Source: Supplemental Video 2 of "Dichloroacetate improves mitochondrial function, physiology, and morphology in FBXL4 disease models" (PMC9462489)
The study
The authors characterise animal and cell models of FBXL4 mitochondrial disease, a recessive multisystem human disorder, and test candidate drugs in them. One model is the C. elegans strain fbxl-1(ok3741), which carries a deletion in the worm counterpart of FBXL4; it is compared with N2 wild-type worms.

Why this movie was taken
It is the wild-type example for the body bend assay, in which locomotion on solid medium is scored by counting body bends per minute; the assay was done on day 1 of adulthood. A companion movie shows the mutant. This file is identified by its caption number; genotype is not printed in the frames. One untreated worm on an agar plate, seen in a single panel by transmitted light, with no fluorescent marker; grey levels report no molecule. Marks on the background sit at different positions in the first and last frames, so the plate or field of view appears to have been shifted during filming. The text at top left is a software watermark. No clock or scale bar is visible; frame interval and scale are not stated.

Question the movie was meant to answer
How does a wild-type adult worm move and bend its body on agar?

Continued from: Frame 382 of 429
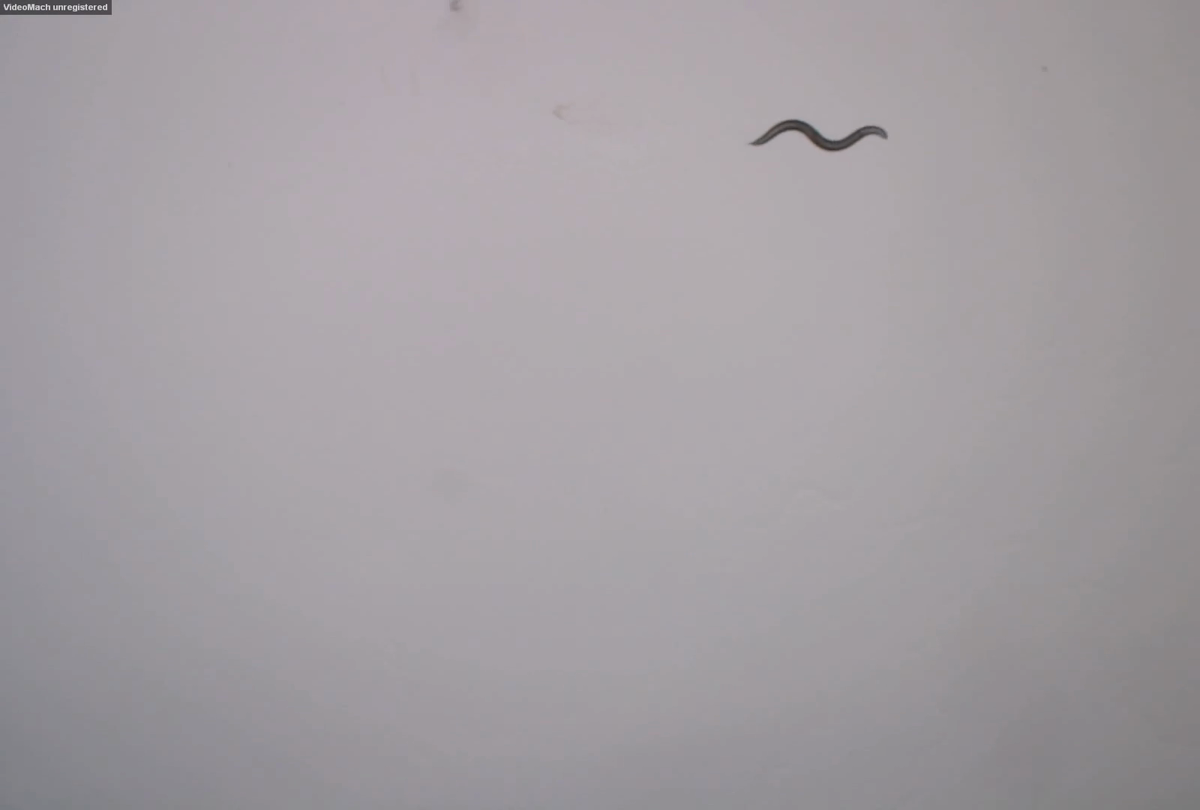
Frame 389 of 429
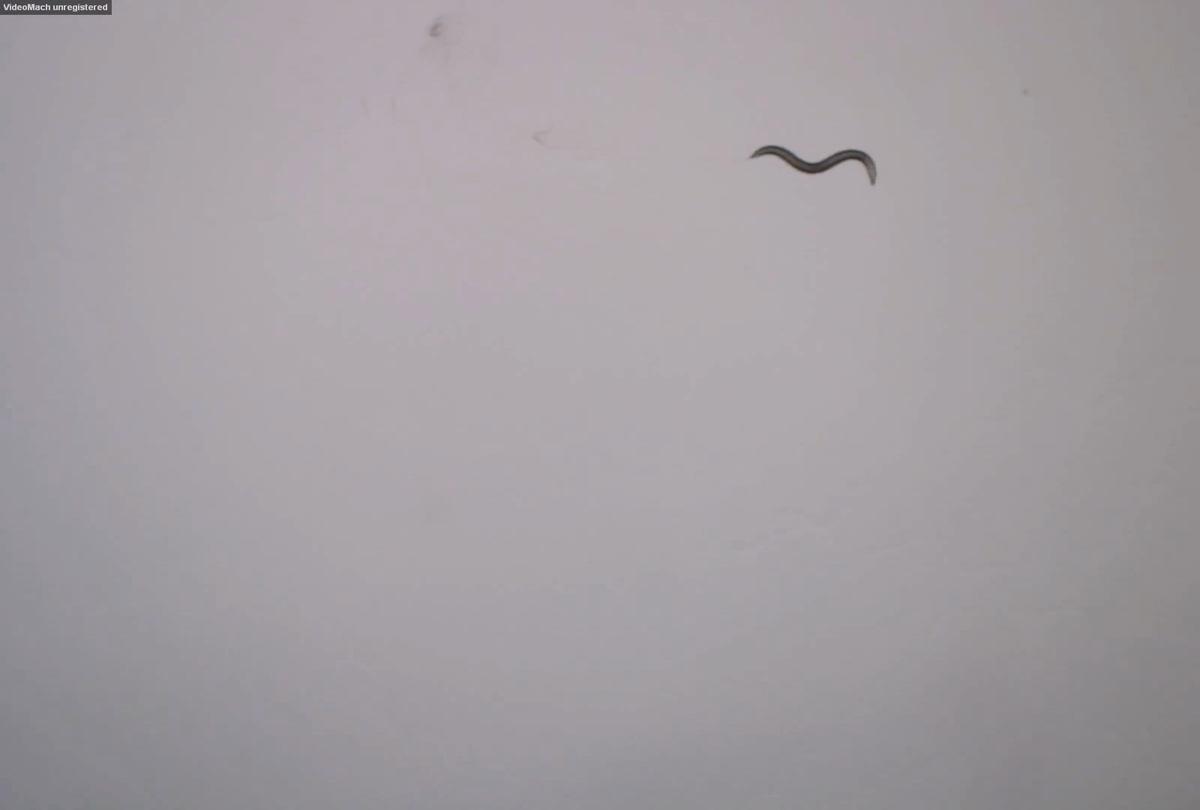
The worm deepens its newest head bend while still crawling forward briskly. The pale head tip, just curling over at frame 382, swings steadily toward the same side and stands almost at right angles to the body by frame 389. Head muscle on the concave side is therefore probably contracting strongly, with the opposite side relaxing, and the bend may steer the next stretch of path that way. The last matching swing was near frame 360, so the cycle is about 28 frames and the fast head rhythm roughly holds.

The view moves again, but relative to the plate marks the tail gains about 0.13 body length in seven frames. The head moves mostly sideways. Both crests and the trough between them stay nearly fixed on the agar, and the tail is now sliding into the posterior crest, so propagation continues with little slip. The deep head bend occurs without reversal, so it fits forward crawling rather than an escape turn.

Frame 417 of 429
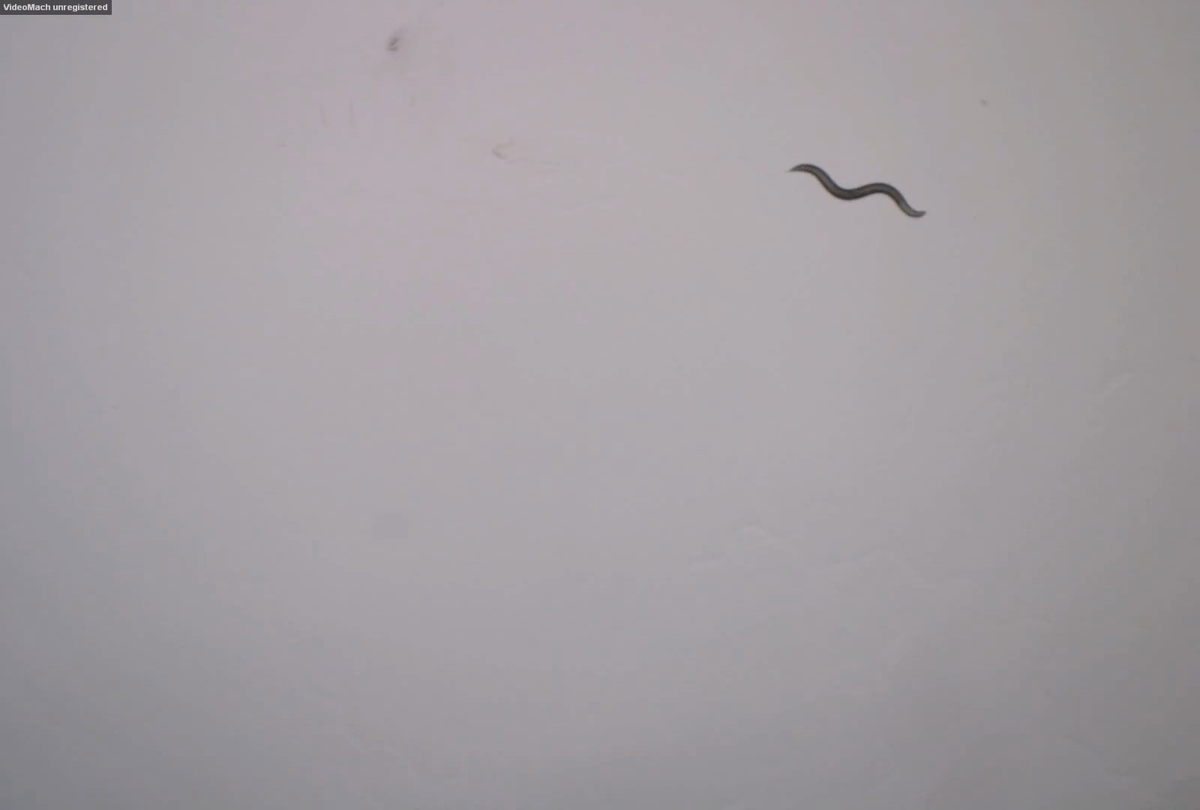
The worm steers toward the side of its last deep head bend while keeping its brisk forward pace, which supports the suggestion that this bend would set the next stretch of path. Its body, nearly level at frame 389, now slants that way: the opposite head swing around frame 400 was shallower, and by frame 412 the head bends steeply to the favoured side again. SMD and SMB motor neurons probably bias head-muscle excitation toward that side, although this view cannot tell dorsal from ventral.

Matching head postures recur about 23 frames apart, so the fast rhythm holds. Relative to the plate marks, the worm gains just over half a body length at a fairly even pace. The crest behind the head at frame 389 stays almost fixed on the agar and is now the posterior crest, with a new one half a body length ahead. Posterior muscle is therefore still reproducing the head's bends with little slip. No reversal occurs, so this is gradual steering rather than an escape turn.

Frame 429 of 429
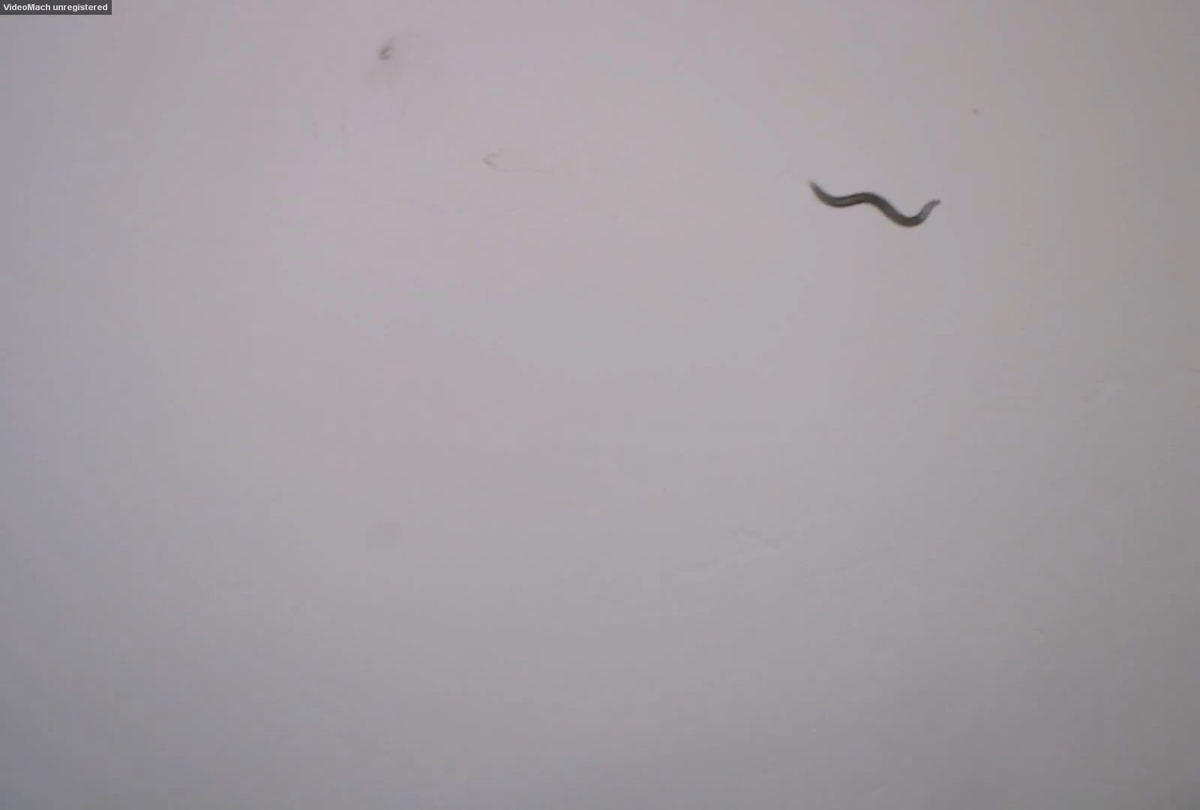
The worm swings its head to the side opposite the recent steering bend while still crawling forward briskly, so it ends the movie mid-cycle. The head tip, just levelling at frame 417, turns over steadily and slants well across the body's line by frame 429. The last such swing was near frame 400, so the cycle is about 28 frames, close to the fast rhythm. Excitation has probably passed to head muscle on the newly concave side as the other relaxes.

Relative to the plate marks, which shift in the final frames, the tail gains about 0.2 body length. It slides out of the posterior crest while the mid-body trough and the next crest stay nearly fixed, so tailward propagation continues with little slip. The trunk still slants toward the steering side, and only the head has turned back, so the movie does not show whether the turn is corrected.

Across the movie, this wild-type worm never visibly reverses. It nearly stops for a few frames three times, and each slow phase recovers, fitting variable motor drive better than progressive fatigue.

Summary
The worm crawls by turning a head rhythm into a wave that travels tailward. Cholinergic motor neurons are known to contract muscle on one side while GABAergic neurons relax the other. B-type motor neurons probably relay each head bend backward, since they sense curvature and bend the body behind it (PMC5780042). The agar's resistance to sideways slip turns that wave into forward thrust.

Timing is in frames, because no interval is given. Measured against plate marks, the worm gains about six body lengths in 429 frames and makes about 13 full head cycles, with no visible reversal. It falters near frame 68 and almost stops near frames 174–179, 198–203 and 278–281, at roughly a tenth of its top speed of about 2.5% of body length per frame. Speed recovers after about frames 107, 228 and 312. The head cycle lasts about 25 frames when the worm is fast and about 45 at its slowest. Plate or view movement, strongest around frames 330–355, produces apparent backward sliding but no visible escape. From frame 355 to the end, the fast rhythm continues, with gentle steering.

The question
A wild-type adult moves by forward undulation that is nearly continuous, broken only by brief arrests. Its head swings from side to side, and each bend passes along the whole body. Crests usually lie about half a body length apart and stay almost fixed on the agar: the body slides forward at about nine-tenths of the speed at which bends travel tailward. Frames 1–43, 140–165 and 355–382 show this best. Bend spacing, rhythm and speed vary within this one worm, as frames 165–273 show. Some head bends are begun, undone and repeated, and these should not be counted as full body bends.

The movie answers how the worm moves clearly, but the assay only partly. Without a frame interval, bends per minute cannot be calculated. In the companion mutant movie the worm also slides backward at times and ends less than one body length from its start after 909 frames, but one worm of each kind cannot define a range.

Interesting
1. Faltering often coincides with a head bend that is started and undone (frames 63–75, 199–205 and 273–282), and the whole wave slows or halts with the trunk's bends kept. A stop signal acting on the rhythm, such as the neuron RIS, which halts motor rhythm while posture is held (PMC6736843), could do this. Confidence is high for the timing and low for the cause. Calcium imaging of RIS and head motor neurons during crawling, then silencing RIS, would test it.

2. Slow phases recur and recover, and the head still bends deeply during them. They probably reflect changing motor drive, although energy supply is not excluded; confidence is moderate. Head swings before recoveries are not consistently larger than others, so swing size alone does not set speed. Timestamped tracking of many N2 and fbxl-1 worms, with motor-neuron calcium and muscle ATP sensors, could separate these. Optogenetic stimulation of muscle during slow phases would test whether contractile capacity is preserved.

3. Forward crawling continues through plate movement without reversal. Touch neurons may not have been excited, or forward drive may have overridden them. Confidence is low, because the stimulus is unknown and moving only the view would deliver none. Calibrated taps with imaging of touch receptor neurons and AVA, in fast and slow phases, would test this.

